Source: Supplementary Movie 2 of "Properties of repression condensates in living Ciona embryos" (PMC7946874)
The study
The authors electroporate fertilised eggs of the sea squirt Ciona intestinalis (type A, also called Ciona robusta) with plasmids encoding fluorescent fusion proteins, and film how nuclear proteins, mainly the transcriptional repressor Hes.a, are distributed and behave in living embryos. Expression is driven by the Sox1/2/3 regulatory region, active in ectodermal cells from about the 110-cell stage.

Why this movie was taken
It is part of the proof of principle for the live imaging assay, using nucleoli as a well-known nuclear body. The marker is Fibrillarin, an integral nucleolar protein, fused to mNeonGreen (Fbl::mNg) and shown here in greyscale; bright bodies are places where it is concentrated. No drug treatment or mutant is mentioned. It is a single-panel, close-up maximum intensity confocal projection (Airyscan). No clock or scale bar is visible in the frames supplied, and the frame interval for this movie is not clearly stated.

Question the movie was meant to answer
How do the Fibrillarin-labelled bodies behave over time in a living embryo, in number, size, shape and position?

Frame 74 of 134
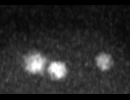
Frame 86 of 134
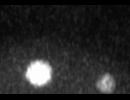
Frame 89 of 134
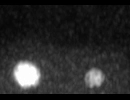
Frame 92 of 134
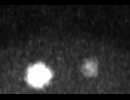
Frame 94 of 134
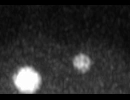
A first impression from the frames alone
Fibrillarin brightness jumps when two nucleoli fuse and never returns to the parental level. The frames show both parents still textured and mostly unsaturated at frame 80. Their product is uniformly saturated by frame 84 and stays so in almost every later frame, while the third nucleolus keeps its usual brightness, so a display change is unlikely. By physics, mixing two droplets of equal composition conserves concentration. The parents sometimes neared saturation earlier (frames 65 and 74), so part of the step may be recovery from a dim, off-focus phase, and a thicker body fills the focal depth better. If those do not account for it, fusion may trigger compaction, extra recruitment, or merging of Fibrillarin-rich domains inside the nucleoli. Those biological causes are inference.

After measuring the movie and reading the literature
Two fusing nucleoli brighten suddenly, once
In the single nucleolus fusion where it could be seen, the merged body became abruptly and lastingly brighter within one frame; thin-body optics explains part of this, and the extra total signal (about 20% or more, cause unknown) was absent in all three other fusions measured.

The tests that would settle the cause, a three-dimensional sum and a check of the Airyscan processing, cannot be run on this 8-bit saturated projection. What follows is one event.

Two neighbouring nucleoli in a living Ciona nucleus touch as two textured bodies and, between frames 81 and 82, become one almost round body that is white to the display limit. Matching to Fig. 1e gives about 6 s for that step (inference). Saturated pixels go from 56 to 277 and stay at 211-464. The summed signal rises 1.20-fold in five-frame windows, 1.17-1.40 over nine measuring choices; windows away from the fusion give 0.95-1.12. So the first reader's observation holds. Unchanged nearby background speaks against a display change. The third nucleolus (0.93) agrees but is a loose control, since it swings by 0.59-1.49 elsewhere.

A brighter peak need not mean more concentrated Fibrillarin. A body no thicker than the axial blur looks dimmer than it is, and pooling two makes a thicker one. Simulated at constant concentration, fitted brightness rises 1.1-1.25-fold, and clipping does the rest. In Movie 8 two small Hes.a droplets fuse with a sharp peak rise and a conserved sum; in Movie 9, with large droplets, the rise is weak. The peak rise is thus seen in 2 of 2 unsaturated fusions of another protein.

The sum does not fit this account. The models predict a clipped-sum ratio near 0.9 and fewer than 100 saturated pixels; sparse focal planes and a nonlinear grey scale reach a mean of only 1.04. But the excess does not repeat: 0 of 3 other fusions show it, and the one other Fibrillarin fusion, in Movie 1, gives 0.87, as simple mixing predicts (already clipped, so a weaker test). The pair also once reached 99.9k, close to the product's 104.3k. I therefore favour depth or image processing for the remainder, which is inference. A hidden third nucleolus is unlikely, because the product forms at the pair's centroid. Rapid Fibrillarin uptake or domain reorganisation remains possible at about 10%.

The source paper prints the jump in Fig. 1e and does not comment on it. The papers on nucleolar coalescence that I opened treat shape, volume and kinetics. What is new is small: a measured jump in one event, with an unexplained part. Raw stacks of several fusions would decide it.

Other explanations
1. Global display or exposure change (about 1%): nearby background unchanged, third body 0.93.
2. Pair dim through depth, product well placed: counted within the best explanation. For: pair best frame 99.9k; third body swings. Against: one-frame step, held for over 50 frames; simulated sparse planes give at most 1.04 on average.
3. A hidden third nucleolus joins (about 5%): fitted R-cubed rises about 1.6-fold, which would suit it, and the lower-left body leaves the crop near frames 68-71. Against: the product forms at the pair's centroid and nothing approaches in frames 77-81.
4. Biology, meaning fast recruitment or reorganisation of Fibrillarin (about 10%): for, the sum excess. Against, 0 of 3 other fusions show it, it takes about 6 s, and fitted size is larger, so pure compaction is unlikely.
5. Gradual rise in expression: real (Fig. 1d) but cannot make a one-frame step.
About 9% is left for causes not listed.

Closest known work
Nearest: PMC7946874 (source, opened). Same event, printed in Fig. 1e; brightness neither mentioned nor measured. What is left as new is only the measurement of the jump and its unexplained excess in that one event.
PMC6879204 (passages opened): human nucleolar coalescence by shape, volume and motion; same process, no brightness step in the passages read.
PMC8613291 (passages opened): modelling of coalescence kinetics; no marker brightness in the passages read.
PMC8580480 (abstract only): theory of labelled condensate dynamics.
Five searches gave no title or abstract reporting a fusion-linked Fibrillarin brightness step; not exhaustive.

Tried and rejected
Ideal mixing through a linear maximum projection, five blur settings: sum ratio 0.87-0.93, too low. Sparse z-planes and gamma 1.5 or 2: mean ratio 0.88-1.04; some match the saturated count but not the sum. Column-sum projection: about 1.0 before clipping (inference, not simulated). Pure compaction: fitted radius about 12 px vs 10.9 px predicted. First fusion, frames 7-10: sum about 11k to 13k, but the non-fusing body rose similarly. Third body as a tight control: dropped, because its null ratios span 0.59-1.49. Over the long windows (67-81 vs 82-96) the third body rose 1.29-fold and the pair/product 1.23-fold, so those windows show no specific rise; only the one-frame step is specific. First Movie 1 measurement, fixed background: about 218k to 206k; replaced by local background, 177.5k to 153.6k.

